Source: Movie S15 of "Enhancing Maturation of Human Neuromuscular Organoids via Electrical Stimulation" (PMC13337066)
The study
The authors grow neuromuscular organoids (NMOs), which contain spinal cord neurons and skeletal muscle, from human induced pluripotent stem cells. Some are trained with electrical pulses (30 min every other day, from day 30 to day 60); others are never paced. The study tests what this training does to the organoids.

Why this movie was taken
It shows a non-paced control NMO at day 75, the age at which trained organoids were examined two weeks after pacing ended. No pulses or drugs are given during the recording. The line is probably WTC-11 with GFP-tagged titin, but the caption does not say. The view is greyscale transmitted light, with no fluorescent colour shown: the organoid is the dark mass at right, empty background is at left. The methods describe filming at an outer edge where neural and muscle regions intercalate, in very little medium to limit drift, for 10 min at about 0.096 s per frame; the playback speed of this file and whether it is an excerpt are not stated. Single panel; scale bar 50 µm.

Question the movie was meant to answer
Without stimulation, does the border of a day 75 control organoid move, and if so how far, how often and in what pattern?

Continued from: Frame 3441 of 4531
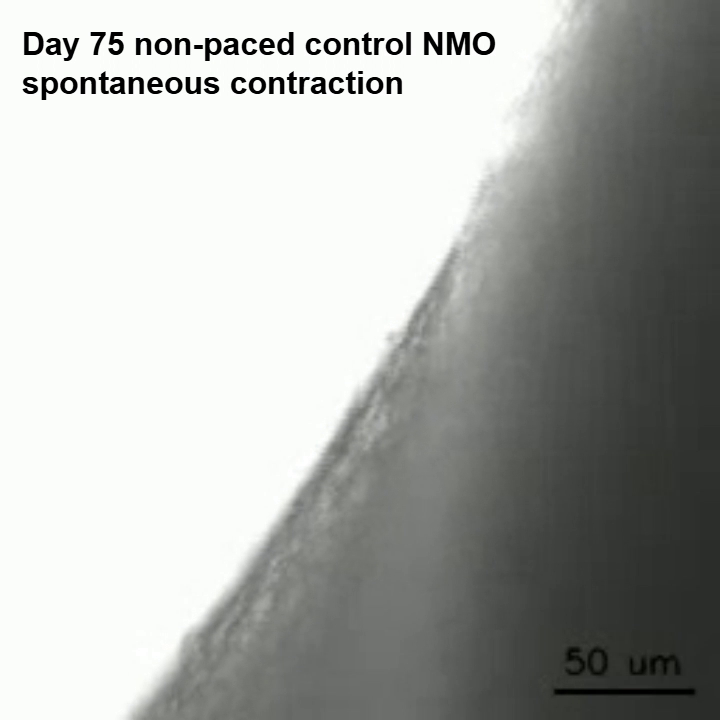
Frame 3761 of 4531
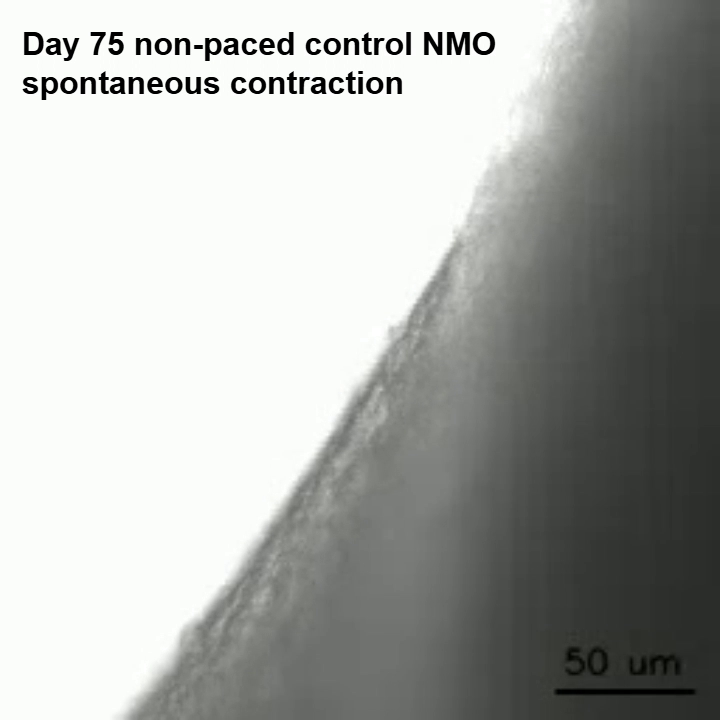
The muscle shows no fourth contraction here, and the organoid settles back into slow creep. The knob, the patch below it and the lower bump all end about 2–3 µm from where the third recoil left them, shifted slightly outward and along the border toward the upper rim. Their spacing hardly changes, and no inward pull appears.

If every frame was kept, that is roughly 0.1 µm per second, close to the earlier creep and far slower than any of the contractions. The small outward part comes partly in the first second or two and fits soft tissue relaxing viscously once crossbridges have let go. Slow settling or rolling of the whole body probably supplies the rest, since the rim moves as one piece.

As after the earlier pulls, quick release gives way to creep. About 30 s passes without a pull lasting a second or more, so the fibres rest for long stretches between episodes; only shorter twitches could have been missed.

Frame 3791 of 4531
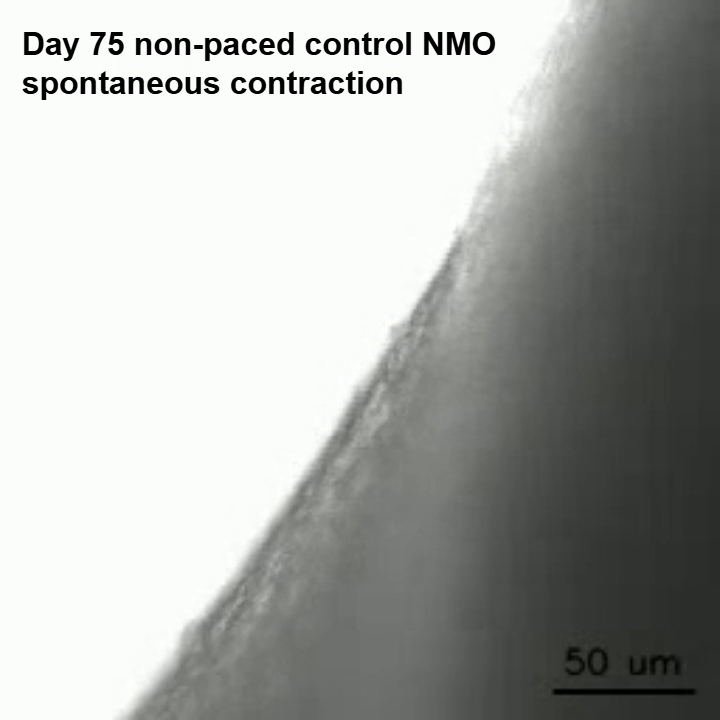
The muscle probably contracts a fourth time and completes the whole cycle within this interval. The rim is still at first, then the knob is drawn about 4–5 µm, in nearly equal parts toward the core and along the border, within 10 frames. It recovers most of that over the next 10, ending within about 1 µm of its start. If every frame was kept, the pull and release fit within about 2 s.

The fast return to almost the same place fits calcium release and crossbridge pulling, followed by calcium reuptake and elastic recoil, and cannot be settling. The lower rim and upper step move inward about 3 µm too, so the pull is shared more evenly than in the second and third episodes. Deeper fibres may be acting through the whole rim, although this uniformity also makes a brief rocking jolt harder to exclude.

The four onsets are separated by roughly 5, 53 and 34 s, so the activity recurs irregularly. This pull is much smaller than the first but about the size of the second and third, which may mean similar numbers of fibres were recruited each time after the first.

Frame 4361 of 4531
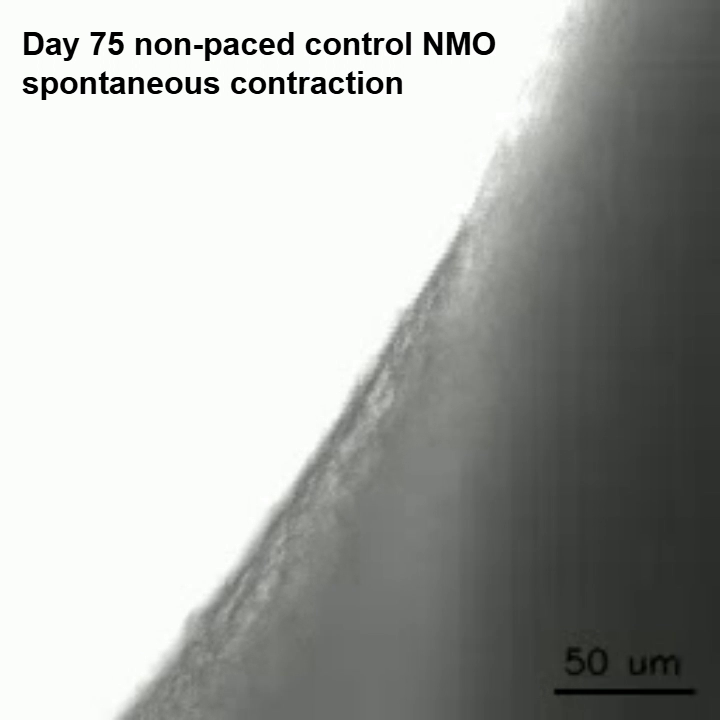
The organoid returns to slow creep after the fourth contraction, and the muscle shows no further pull. The knob, the bright patch below it, the upper step and the lower bump all advance about 4–6 µm along the border toward the upper rim, with only about 1 µm of outward movement. If every frame was kept, that is about 0.1 µm per second over 55 s, gradual and without reversal.

The fourth pull had already recoiled almost fully, yet the creep continues at its earlier rate. That favours passive settling or slow rolling over viscous recovery of the muscle. The knob also looks flatter and a faint bulge appears on the lower rim, which would fit new surface turning into profile.

The fourth cycle took about 2 s and left almost no trace, but one like it would still show here, because the rim keeps its smooth path at moments less than a second apart. The muscle therefore probably rests through this interval, apart from any twitch well under a second or any pull too deep to reach the rim.

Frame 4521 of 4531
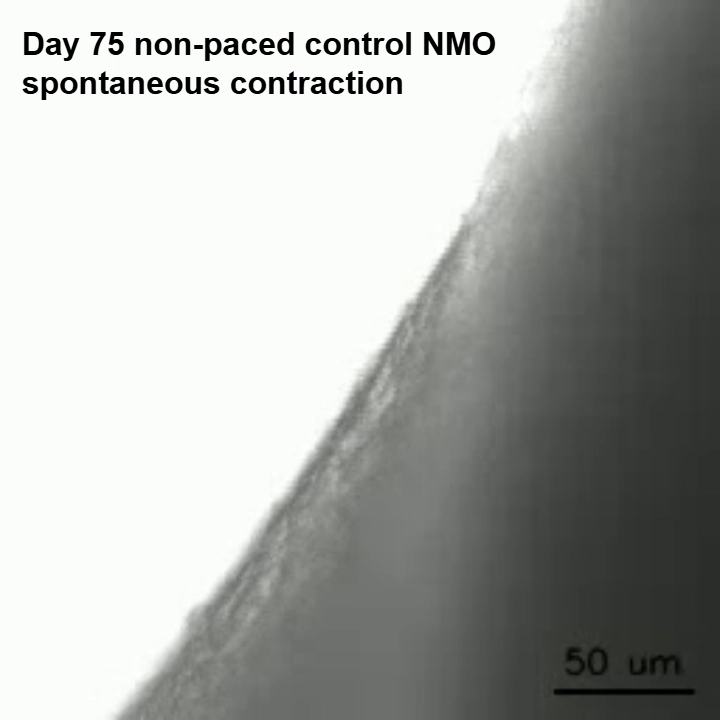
The muscle shows no fifth contraction, and the organoid keeps creeping slowly. The knob, upper step, bright patch and lower bump end about 1–2 µm further along the border, with no inward pull or recoil and their spacing kept. The knob's edge looks a little sharper, probably a slight turn or focus change. If every frame was kept, this is roughly 15 s at about 0.1 µm per second, the same rate as just before, so the settling or rolling has not yet stopped.

Without pacing, this tissue can still generate force: four probable contractions displaced the border about 4–11 µm, each largely released within a few seconds, with onsets roughly 5, 53 and 34 s apart. That suggests irregular recruitment of deeper fibres, without showing whether motor neurons or the muscle started it. Twitches well under a second could still be missed. The times are also provisional, because 4531 frames at the stated interval make only about 7 min, not 10.

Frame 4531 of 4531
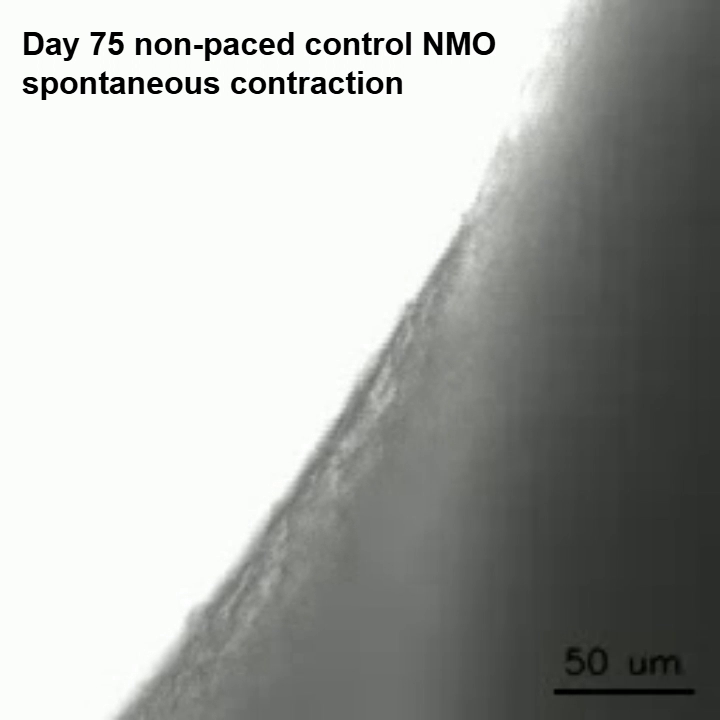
The muscle stays relaxed through the final interval, about 1 s if every frame was kept. The knob, bright patch, upper step and lower bump all stay within about 1 µm of their starting positions, with no inward pull or recoil. Each of the four earlier episodes moved the border by several micrometres within about a second, so a pull of that size would have shown here. Smaller or deeper contractions that do not reach the rim remain possible.

The recording therefore ends with the muscle at rest. No further episode was seen for roughly 70 s after the fourth, longer than any gap between the four. This unpaced organoid can probably contract on its own, but the four episodes cluster late and irregularly, and they are too few to define a frequency. Blocking acetylcholine receptors would help show whether motor neurons drive them: in other human nerve-muscle organoids, curare abolishes spontaneous contractions (PMC8346474).

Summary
In this organoid, motor neuron firing or self-excited immature fibres should raise muscle calcium; crossbridges then shorten the fibres and tug the border, and calcium reuptake with elastic recoil releases it. Only border movement is visible. Times assume every frame was kept at 0.096 s.

For about 270 s the rim glided along itself without stopping, slowing smoothly from about 0.3 to 0.15 µm/s, probably from passive settling or rolling. No clear contraction occurred, only one faint inward flicker of under 0.5 µm near 132 s. At about 270 s the rim shifted about 9 µm within a fraction of a second, reached about 11 µm, and recoiled smoothly over a few seconds. A second pull of about 4 µm followed about 5 s later and was over within about 1.5 s. A third at about 328 s moved the knob about 5 µm and bent the rim unevenly before release. A fourth at about 362 s moved it 4–5 µm and nearly restored it within 2 s. Creep at about 0.1 µm/s filled the rests and continued to the end, about 435 s. Altogether, drift carried rim landmarks roughly 75 µm along the border and 13 µm outward, far more than any single pull.

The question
Largely yes. The unpaced border moves by slow drift throughout, plus four fast, probably contractile episodes of roughly 11, 4, 5 and 4–5 µm, of which about 9, 3, 4 and 3 µm point toward the core. Frames 2811–2849, 2865–2881, 3417–3449 and 3769–3793 show them. Onsets lie about 5, 53 and 34 s apart: a close pair and two single pulls, irregular and all in the last 40% of the recording. Four events cannot define a frequency. A pull lasting a second or more would have been seen; shorter twitches could be missed, and brief rocking is not fully excluded. Playback speed is unknown, so intervals and rates are provisional. One organoid cannot represent all controls. The movie does not show whether neurons triggered the pulls, or how training changes them. In related human nerve-muscle cultures, curare stops spontaneous contraction (PMC8346474, PMC10730704), so a neural trigger is plausible.

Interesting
First, the largest pull comes after a long silence and is followed within about 5 s by a small one; the last three are similar in size. This could mean a bursting circuit that recruits many fibres first and fewer afterwards, or brief fatigue. Confidence is moderate for the pattern, low for the cause. Calcium imaging of neurons and muscle in several organoids would test it.

Second, the pulls differ in duration: the first and third stay drawn in for about a second, while the second and fourth are brief. The first recoil roughly halves every 0.8 s, as expected from viscous tissue. Bursts of different length would explain the holds. Confidence is moderate for the difference, low for the cause. Calcium and force recorded together, with acetylcholine receptor block, would separate neural bursts from tissue mechanics.

Third, the force is patchy. The second pull is about twice as large at the knob as at the lowest rim, and in the third the upper step eases out while the stretch below the knob is still being drawn in. Active fibre groups may be separate and coupled through softer neural tissue. Confidence is moderate, since rolling could mimic it. Strain mapping followed by staining for muscle and neuromuscular junctions could match movement to anatomy.

Fourth, a day 60 control and a trained day 75 organoid filmed in the same study (Movies S12 and S16) drift in the same slowing way, by about 40 µm. This supports a passive cause tied to how the organoids are mounted. Confidence is moderate; filming an organoid with its muscle silenced would test it.

